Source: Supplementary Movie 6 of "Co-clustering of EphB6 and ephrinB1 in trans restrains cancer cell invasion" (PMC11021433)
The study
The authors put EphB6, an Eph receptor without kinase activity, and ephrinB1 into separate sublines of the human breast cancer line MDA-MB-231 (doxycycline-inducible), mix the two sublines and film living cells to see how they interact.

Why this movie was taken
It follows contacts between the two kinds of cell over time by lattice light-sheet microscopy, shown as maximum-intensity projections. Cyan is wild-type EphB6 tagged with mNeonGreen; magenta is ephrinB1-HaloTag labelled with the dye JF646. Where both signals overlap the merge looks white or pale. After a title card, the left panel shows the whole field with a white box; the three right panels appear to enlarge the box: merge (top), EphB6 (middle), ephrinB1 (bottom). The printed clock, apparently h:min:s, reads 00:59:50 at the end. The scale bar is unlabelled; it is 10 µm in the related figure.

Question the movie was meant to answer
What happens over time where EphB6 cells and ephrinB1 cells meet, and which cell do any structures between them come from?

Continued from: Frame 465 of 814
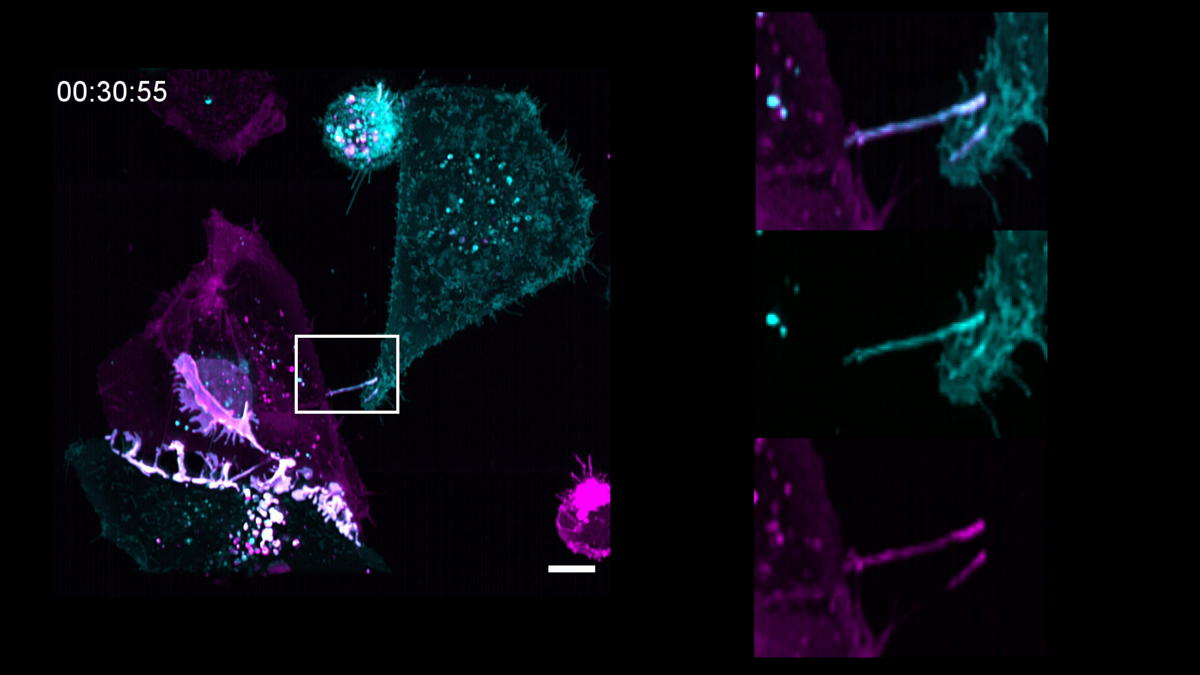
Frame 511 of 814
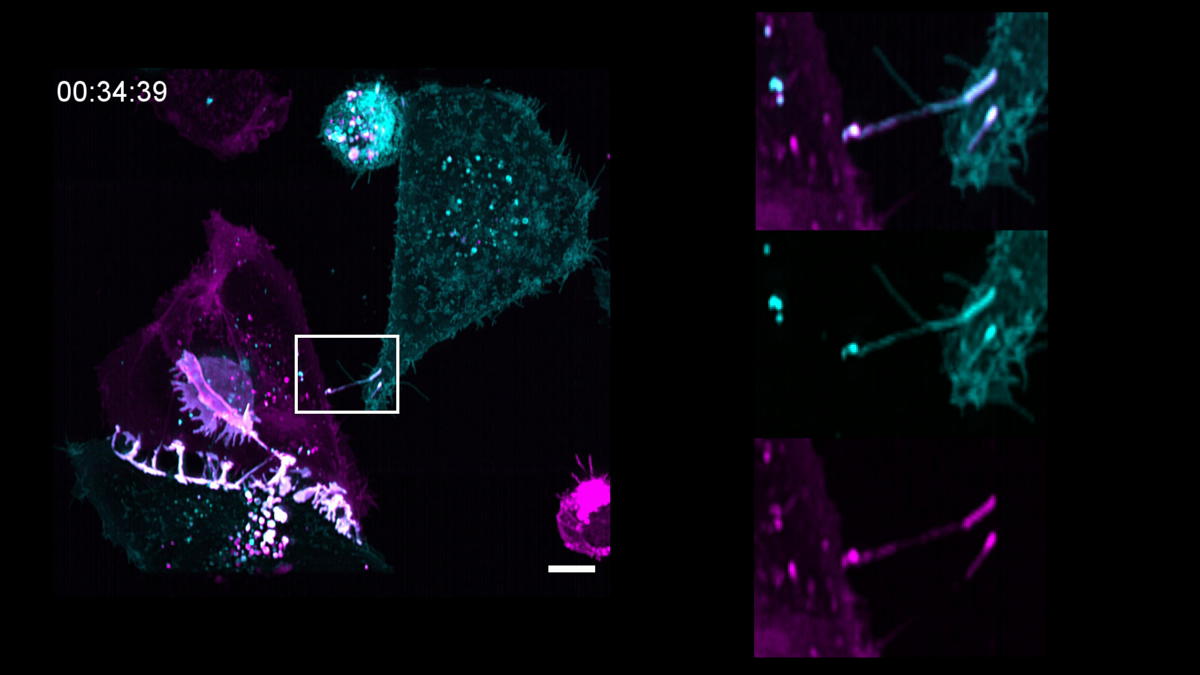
The EphB6 tubule carries another batch of concentrated receptor–ligand complexes along its shaft toward the ephrinB1 cell. By 32:54 a bead of both proteins has appeared about 4 µm short of the tip. It looks double at 33:32, then compact, and by 34:39 it is next to the tip, having moved at about 2.6 µm/min, much like the front before it. Retrograde actin flow inside the bound ephrinB1 protrusion may pull it, or EphB6-cell motors may push it outward; a travelling membrane bulge would look alike. The tip still stops at the ephrinB1 cell's edge.

An EphB6-only filopodium also seems to branch from mid-shaft around 32:54, reaching about 7 µm before partly shortening. If it is a true branch and not an overlap in the projection, the shaft remains active, protrusive EphB6-cell membrane.

The second co-cluster compacts and brightens, then lengthens again, while the tip around it sends out long filopodia. It still forms no crossing tubule. By 34:39 the double-positive bar over the ephrinB1 cell is fringed along its whole border-facing side by more than a dozen fingers, some branched, so many projections have grown there within about 15 minutes.

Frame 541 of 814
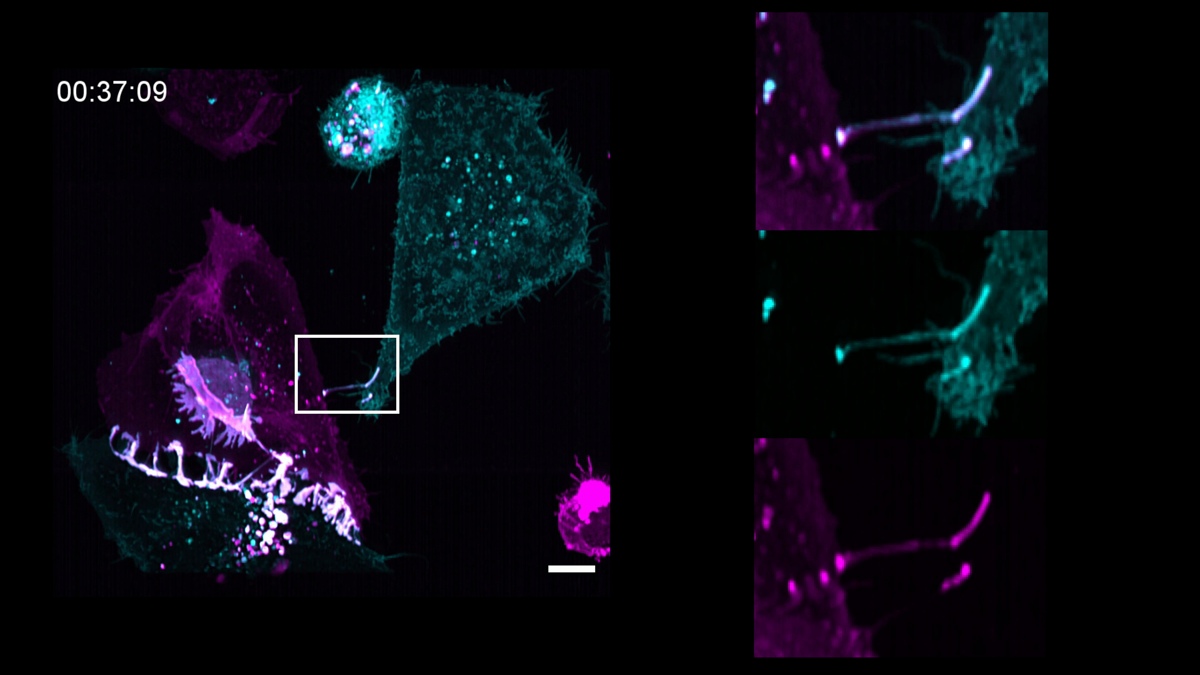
The bead of receptor–ligand complexes has finished its outward trip, and the EphB6 tubule now holds it as a bright terminal cap. By 35:09 the bead has merged with the tip, and the cap stays at the ephrinB1 cell's edge while the tubule remains about 9–10 µm long. Complexes probably collect there because the tip is anchored to ephrinB1 membrane. EphrinB1-only puncta approach the edge near the tip from about 36:24, possibly vesicles bringing more ligand, though none visibly fuses.

At the base, the co-cluster lengthens into a bright rod that meets the shaft at a sharp bend from 36:24, so the two segments are probably held along different directions.

The second co-cluster tries again: by 35:31 a faint double-positive streak stretches to the tip's margin, then shortens into a bright body by 36:24 and swings round. Separate, mostly EphB6-only filopodia reach about 5 µm into the gap beneath the tubule by 37:09, so the EphB6 cell keeps probing, without a second crossing.

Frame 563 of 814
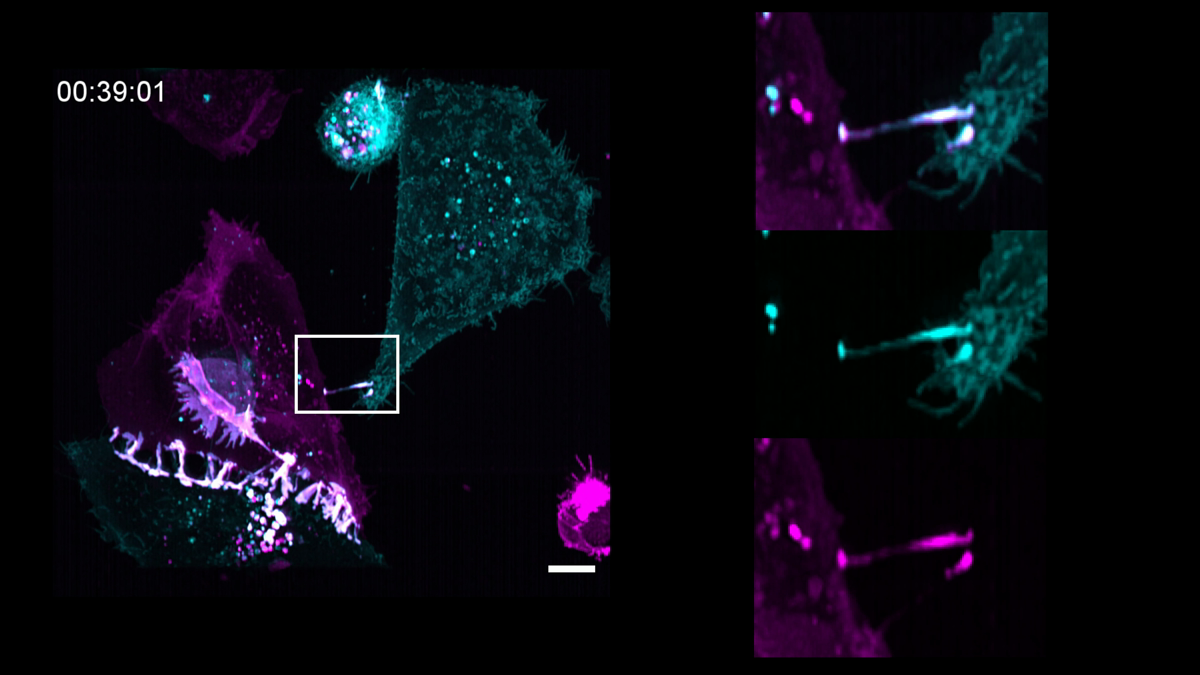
The EphB6 tubule pulls its bent base into line, shifting its richest receptor–ligand region outward. From 37:09 to 38:08 the basal rod shortens while the bend fills with both proteins. By 39:01 the bend is gone and a thick, bright segment about 4 µm long forms the near half of a nearly straight tubule. The whole path shrinks from about 13 to 10 µm, although its cap stays at the ephrinB1 cell's edge. Tension probably freed the rod from its hold on the EphB6 tip, or complexes slid past the bend; tilting in depth could add to the shortening.

Just behind the cap, EphB6 becomes faint while ephrinB1 remains traceable, so complexes may be leaving this stretch or its membrane thinning. EphrinB1 puncta move away from the cap's position without visible fusion, giving no support for my delivery idea.

The second co-cluster stays compact and by 39:01 holds more EphB6. A faint ephrinB1 strand again runs toward it, but no second tubule crosses.

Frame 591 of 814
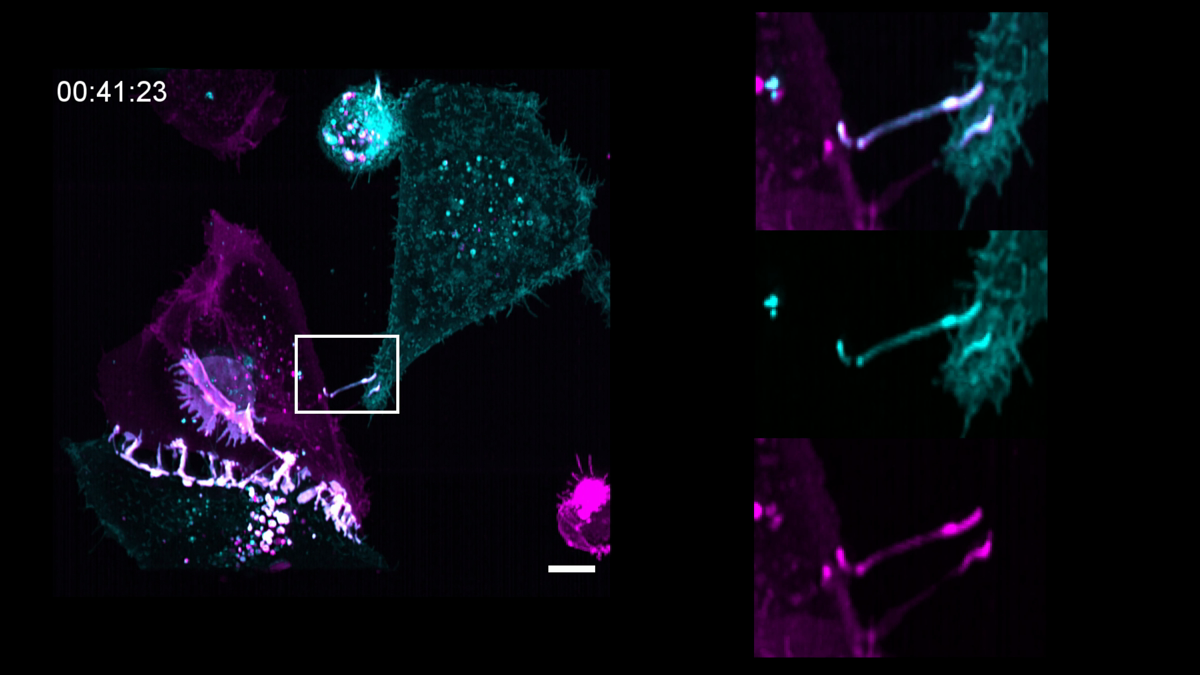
The EphB6 tubule refills its depleted outer shaft from the base, with a front rich in both proteins advancing toward the ephrinB1 cell. At 39:31 the front lies about 5 µm short of the cap, and by 41:23 about 1.5 µm, a steady 2 µm/min or so, slightly slower than the earlier bead. Meanwhile the thick basal segment shortens, so it probably supplies the complexes.

The front is abrupt and ends in a small bead, while the cap ahead of it has stretched into a hook. EphB6 in the stretch between them is several times dimmer than behind the front, but it can be followed without a break, so the tubule stays continuous. The outer membrane has probably thinned or lost complexes and is now reloaded; transport within the tubule and a travelling change in its width would look similar.

A broader ephrinB1 protrusion extends toward the second co-cluster, and by 41:23 an ephrinB1 strand links them clearly. The cluster lengthens from a compact body into a curved streak, perhaps drawn out by this tether. EphB6 does not yet follow the strand across.

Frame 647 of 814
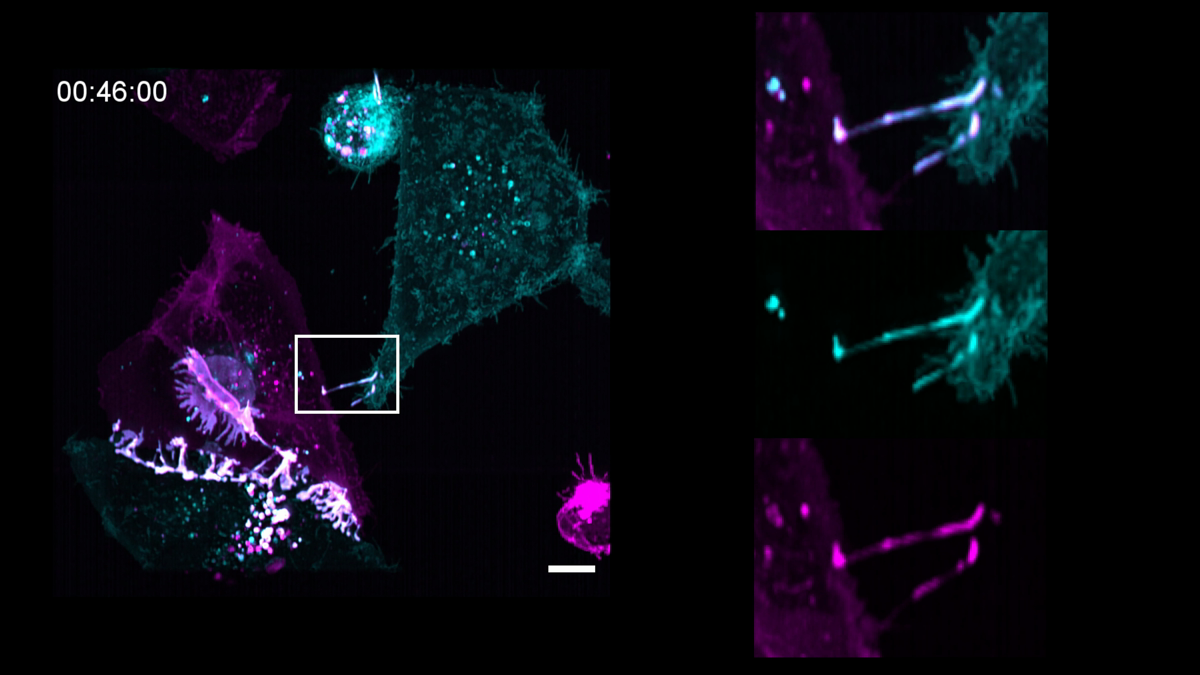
The EphB6 cell begins a second tubule from the second co-cluster, repeating the first one's sequence. Between 41:23 and 43:45 the cluster breaks into two bodies, then condenses into one EphB6-rich body. By 45:15 it lengthens past the tip's margin, and by 46:00 it forms a double-positive streak about 6 µm long, gaining roughly 2 µm/min. A faint ephrinB1 strand continues from its outer end to the ephrinB1 cell; the protrusion thins around 43 minutes and broadens again, but a weak link stays detectable. Contact probably comes first and EphB6 membrane then follows the bound track, whether pushed by actin or drawn by the tether.

In the first tubule, the advancing front meets the cap by 42:15, which completes the refilling of the thinned shaft. The tubule then holds, its cap compacting while its shaft becomes beaded, and from about 44:00 a new bead leaves the base outward.

Beside the first tubule's base, a punctum rich in ephrinB1 and also carrying EphB6 appears by 44:02 and is separate by 44:22. It may be co-clustered membrane pinched off for uptake by the EphB6 cell, but the projection cannot show whether it is inside.

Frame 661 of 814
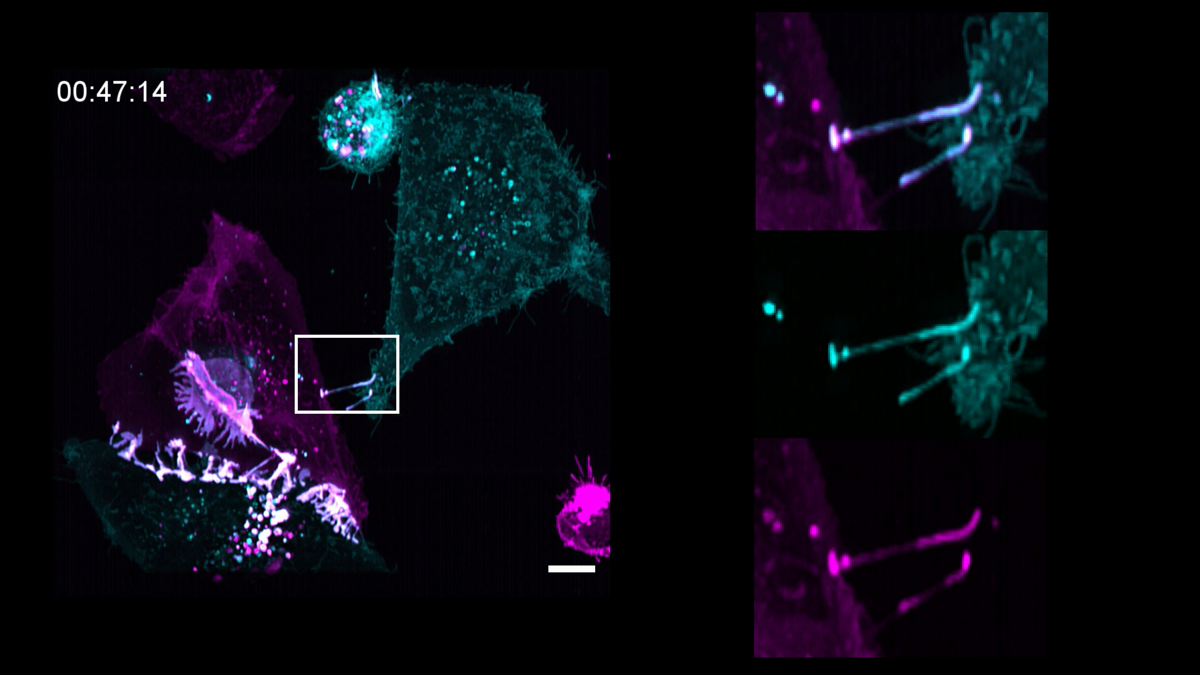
The EphB6 cell keeps extending its second tubule, more slowly than before: its tip gains about 1 µm in 74 s along the ephrinB1 strand that still links it to the facing cell. EphB6 becomes more continuous between base and outer streak while the basal body shrinks, so the co-cluster probably feeds the shaft, as in the first tubule.

The first tubule stays near 11 µm, yet still carries complexes outward. A mid-shaft bead moves from about 4 to 1 µm short of the cap, fast at first, then slowing near the cap. The cap flattens across the shaft along the ephrinB1 cell's edge, perhaps spreading its adhesion there, while the link behind it thins.

Nearby, an EphB6-only filopodium extends about 7 µm into the gap at 46:30, then bends back or retracts by 46:52. The contrast suggests that bound ephrinB1, rather than protrusion itself, makes tubules last.

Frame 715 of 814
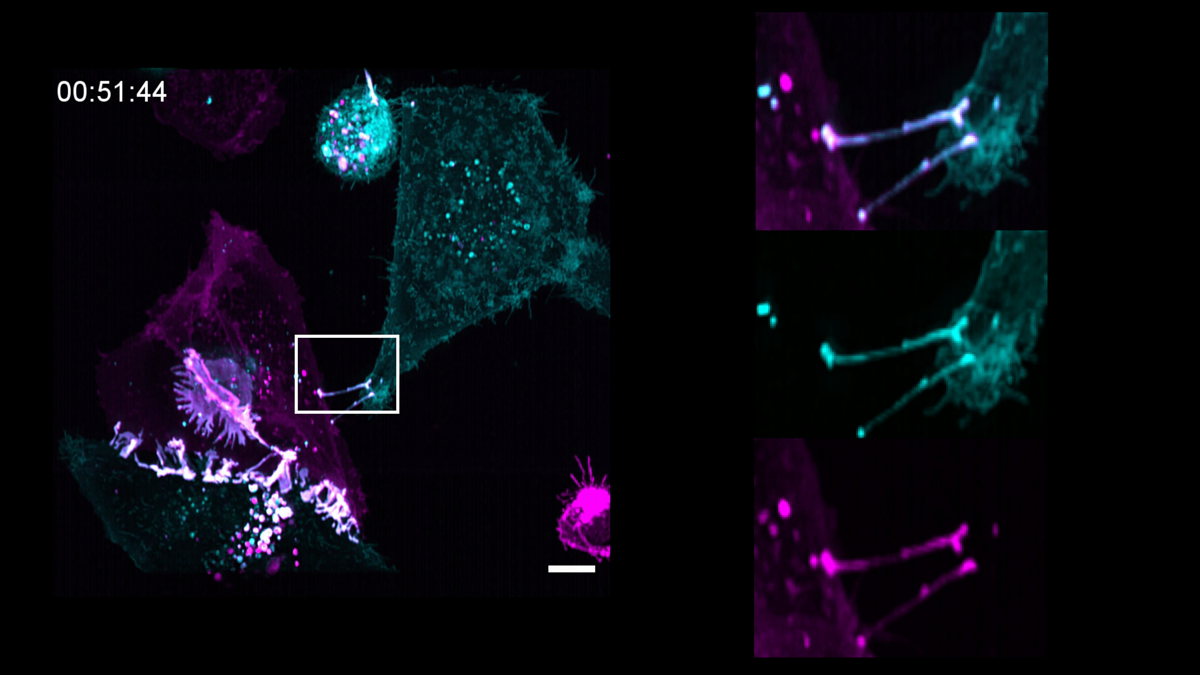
The EphB6 cell completes its second crossing, so the contact now has two tubules of the same origin. The second grows from about 6 to 9 µm by 49:29, faster than the slowdown I noted before, then nearly stops where its tip meets the ephrinB1 cell's edge. A double-positive cap brightens there from 48:44, as at the first tubule, while the base shrinks and the shaft thins. Complexes probably move outward and collect at an anchored tip. A late gain of about 1 µm coincides with a slight backward shift of the base, so it may be stretching.

The first tubule absorbs its last bead into a compact cap and holds its place. Its base splits into two roots, clearest by 51:44, probably because co-clustered membrane is held at two sites on the EphB6 tip, although overlapping filopodia could look similar. The tip's long filopodia shorten while both tubules persist, supporting stabilization by bound ephrinB1.

The first tubule's enlarged cap no longer just touches the ephrinB1 cell: it now overlaps the cell's outline by roughly 1.5 to 2 µm. It may be spreading over the surface or pressing into the cell, which a projection cannot separate. The second tubule's cap stays close to the edge.

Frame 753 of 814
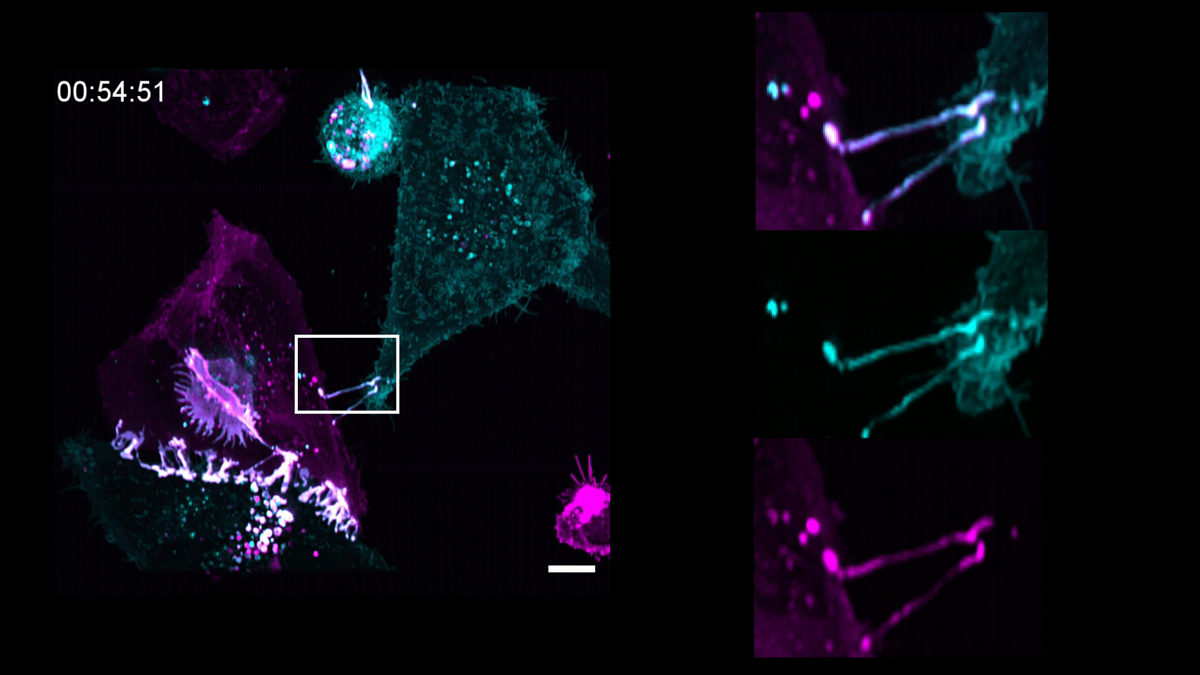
The EphB6 cell maintains both tubules and remodels their roots while the shafts refill. By 52:51 the two roots of the first tubule have merged into one thick, bent base, so one anchor probably let go or the co-clustered membranes zipped together. Over the next minute its beaded shaft fills with more even EphB6 and ephrinB1, consistent with the base again supplying complexes.

The outer cap lengthens and overlaps the ephrinB1 cell's edge. From 52:51 a kinked, narrow neck joins it to the shaft, dim for both proteins. This might precede scission and engulfment by the ephrinB1 cell, but no separation is visible, and a bend in depth could look similar.

The second tubule keeps its capped tip at the edge while its shaft becomes more continuous and its base swings into a hook toward the first root by 54:51. Meanwhile the EphB6 tip re-extends filopodia, then broadens into a rounded sheet below the roots, so its actin stays protrusive rather than collapsing.

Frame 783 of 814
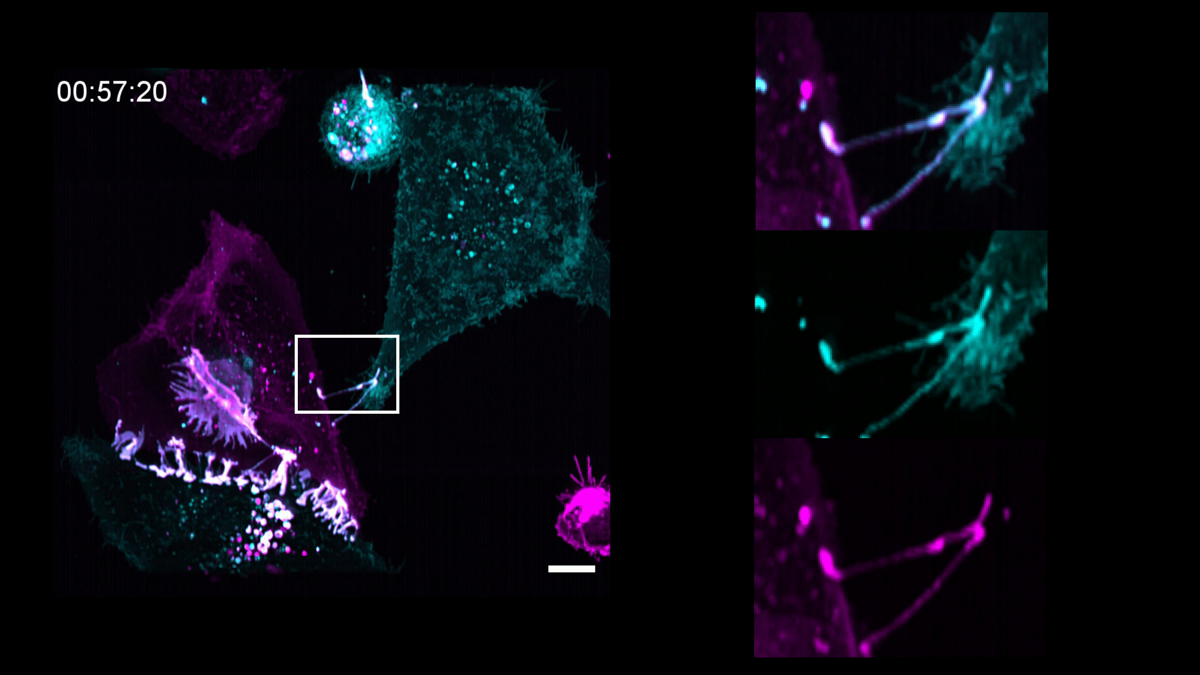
The EphB6 cell brings the roots of its two tubules together. The hooked root of the second closes onto the first, and from 56:13 both shafts appear to meet where a double-positive rod runs back over the EphB6 tip. Co-clustered membranes may zip together there, but roots merely touching or overlapping in depth would look the same. During the shift the second tubule slackens, kinking and curling near its cap by 55:43, then straightens, as if tension returns.

The first tubule's even shaft breaks into beads by 56:13. They coalesce, and the bead then moves toward the EphB6 cell, about 3 µm in roughly 70 s, so transport is not only outward. Retrograde actin flow could draw it back, or membrane tension could make the shaft pearl and shift the swelling. The outer shaft dims, but the neck behind the cap fills in, weakening my suggestion of imminent scission.

A double-positive punctum approaches the second cap by 57:20, but it comes from deeper in the ephrinB1 cell, where it is first seen at about 56:40. It is therefore not a fragment newly shed by this cap; it may be an older vesicle of transferred complexes. The EphB6 tip's smooth sheet gives way to many short filopodia, without collapse.

